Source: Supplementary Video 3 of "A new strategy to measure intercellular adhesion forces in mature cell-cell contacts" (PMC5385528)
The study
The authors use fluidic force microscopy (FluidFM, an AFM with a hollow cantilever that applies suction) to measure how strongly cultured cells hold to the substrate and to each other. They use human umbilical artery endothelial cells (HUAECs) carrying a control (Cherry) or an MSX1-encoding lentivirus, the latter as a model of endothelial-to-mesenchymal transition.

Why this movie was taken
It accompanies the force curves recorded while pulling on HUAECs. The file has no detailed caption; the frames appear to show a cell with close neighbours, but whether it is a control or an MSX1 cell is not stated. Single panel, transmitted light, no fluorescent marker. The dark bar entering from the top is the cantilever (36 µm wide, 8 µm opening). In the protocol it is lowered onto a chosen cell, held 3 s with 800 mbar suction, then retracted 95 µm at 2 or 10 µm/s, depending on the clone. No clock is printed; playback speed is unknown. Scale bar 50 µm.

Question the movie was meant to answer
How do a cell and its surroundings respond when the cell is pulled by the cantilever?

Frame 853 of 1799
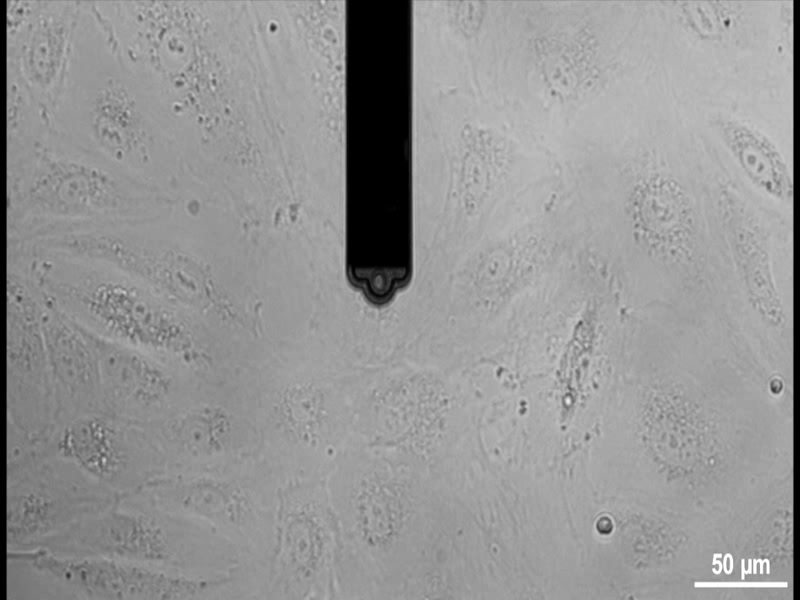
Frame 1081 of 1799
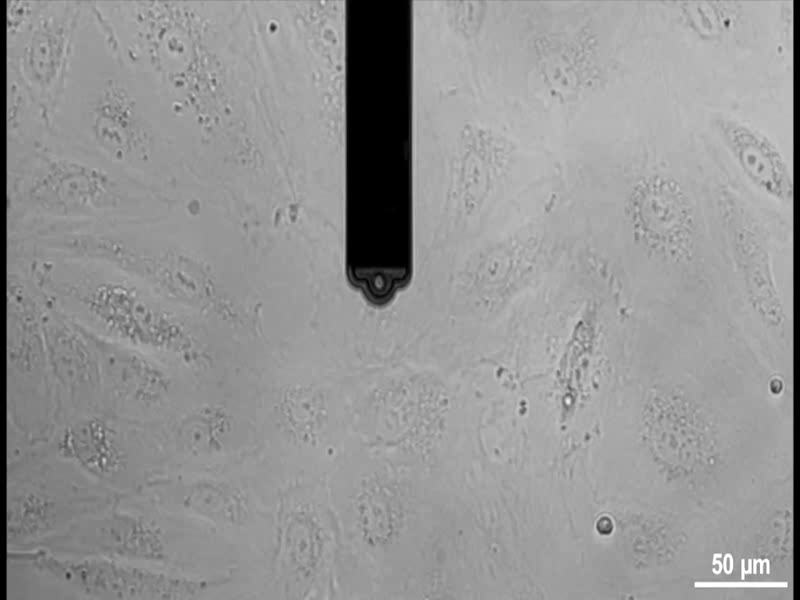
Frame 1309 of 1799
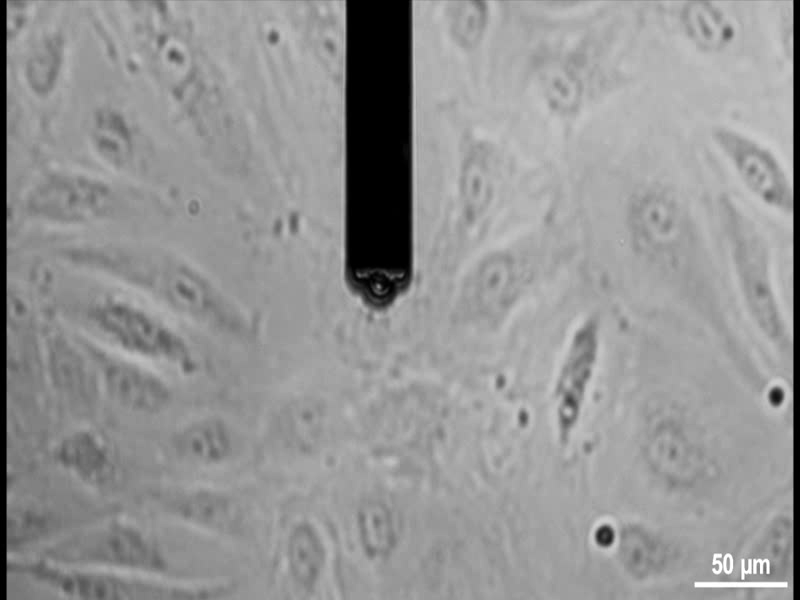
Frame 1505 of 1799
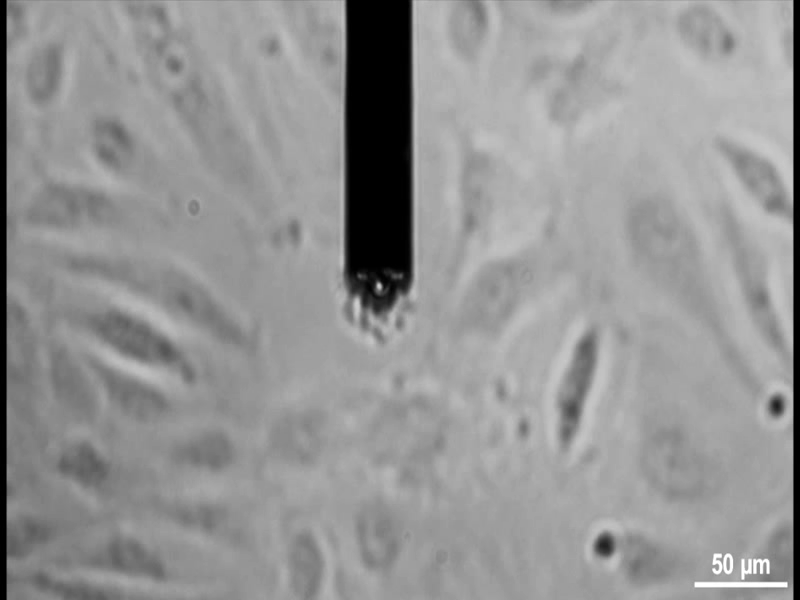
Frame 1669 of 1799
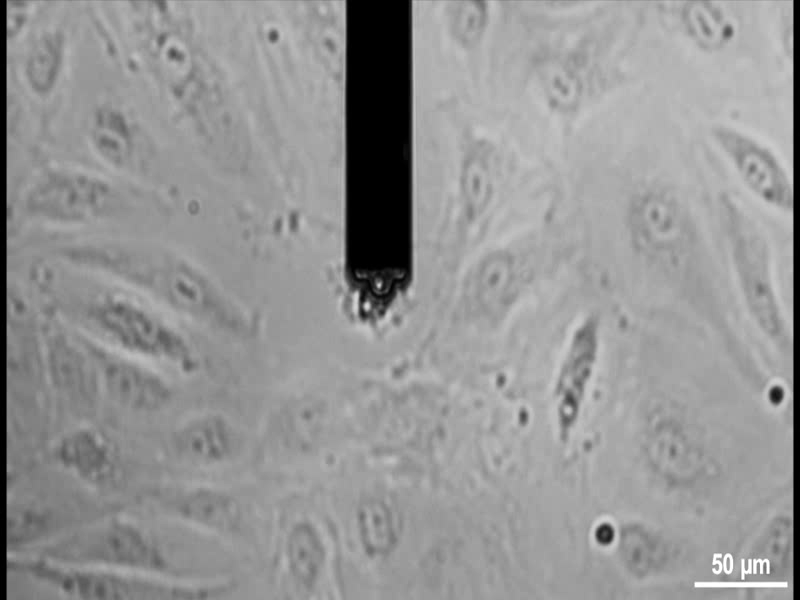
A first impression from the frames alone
The lift-off front widens roughly in proportion to pull height, as if the cell peels at a nearly constant angle. The notes record a curved, beaded band moving from about 14 µm (frame 1170) to about 27 µm (frame 1260) from the aperture, which is about 0.14 µm per frame. If the steady retraction (about 1085-1575) covers the protocol's 95 µm at constant speed, lift at those frames is roughly 16 and 34 µm. The ratio of front radius to height is then about 0.8 both times. This inference suggests a tented cell detaching as a self-similar cone with steady matrix failure at its rim, and not one sudden break. Steady unbinding of adhesions at the front, or a cortex unfolding at near-constant tension, could hold the angle constant. Tenting of granules without matrix release remains an alternative.

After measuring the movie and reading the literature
Pulled cell's lift-off front spreads, slows unevenly
When one vessel-lining cell is pulled out of its sheet, a ring of disturbance spreads outward from the suction hole, roughly in step with the lift in a few directions for a while, but it then slows or stops in others and did not keep pace with the lift in the two other cells measured, so peeling at one constant angle is not established.

The tests that would settle this are missing. The movie has no contact imaging, no synchronised force trace, and only one pull of one cell. The supplement identifies it as a Cherry control endothelial cell taken from a monolayer.

The band itself is real. It moves outward from the tip as the stage drops. The same heights were crossed before the cell was touched, and no band is seen there. Subtracting height-matched approach frames cancels the neighbours and leaves a growing patch around the tip. Sideways image shift gives a height scale of about 0.19 µm per frame, if retraction covers 95 µm.

Does the band widen in proportion to lift? Partly, and for a while. Between about 15 and 35 µm of lift the ratio of radius to height changes by less than 10% in 3 of 8 directions, which favours the reader. In the other 5 it falls, by 13% to about 30%. The radius differs between directions by up to 1.7-fold at the same lift, and the steadiest direction advances in jumps. All three directions that could be followed to 54 µm of lift end at ratios of 0.59-0.73. In the two other cells measured, the ratio falls in 6 of 6 directions (Video 1) and in 4 of 5 (Video 4). Proportional growth therefore repeats in 0 of 2 movies, and a constant peel angle is not supported.

I first read the later part as a stall at the cell margin. The repeat check narrows that. The front is flat at 33-41 µm of lift in 3 directions, but one forward direction is still advancing, its neighbour reaches 44 µm, and a third only slows. At +30° it stops about 8 µm short of the later gap rim, so the border itself cannot be what holds it there. An overlay with the final gap did not help. Blurring at large defocus could also mimic part of the stall.

What remains is an uneven tent that spreads, slows in some directions and recoils at about 53-62 µm, close to the paper's mean separation at detachment of about 58 µm. The paper already describes progressive detachment from its force curves. Traction mapping of pulled isolated cells shows staged release. Whether this band marks release, or cytoplasm drawn up over intact adhesions, is untested. The claim covers this one cell only.

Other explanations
1. Constant-angle self-similar peeling (reader): about 0.08 over the whole pull. For: 3 of 8 directions steady within 10% over part of the lift. Against: 5 of 8 fall, values differ by direction, r/h is 0.59-0.73 by h=54 in all 3 directions followed that far, and 0 of 2 other cells agree.
2. Granules and upper cortex drawn up over intact adhesions: about 0.35 for the band; not excluded, because transmitted light does not show contact.
3. Focus sweep or drift producing the band: about 0.03. Matched approach frames lack it and the far field cancels; field drift removes only about 0.03-0.12 of the slopes.
4. Stall only apparent, from the ridge blurring with defocus or the tracker moving to another feature: about 0.25. Matched control frames end at about 40 µm of lift, and +10° and -10° do not show the stall.

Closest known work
Nearest opened: PMC5385528 (source; passages, Figs 1 and 4, supplement): same pull, progressive detachment known from force only. Left as new: a spatial trace of the disturbed edge in one cell, unevenly slowing.
PMC10103301 (opened, passages): FluidFM pulling of isolated HeLa cells with traction mapping; traction rises, then falls exponentially after peak pull. Same staged-release idea; differs in isolated cells and measurement at the base; no radius against lift in the passages read.
PMC6952389 (opened, word search only): adhesion energy and contact area, no peel front in the passages returned.
Not opened, search abstract only: PMC4222451 (tape peeling theory with a limiting angle); PMC12996985 (FluidFM monolayer protocol).

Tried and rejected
Envelope-threshold front: biased outward by smoothing and static borders. Origin at (379,293): 5-6 µm too far toward the apex. Whole-range linear fits at the side directions: superseded by a check. Ridge tracks at ±10° and at +30° in a check: latched onto static borders. Broken-line knee at +30° lay outside the data, so only its plateau is used. Video 1 at -10° before h=35 (about 42 µm) is a static line. Automatic gap edge at the left: caught by the tip. First height fit: poor residuals, redone in a check. Eight literature searches found no front-versus-lift measurement in a pulled cell.

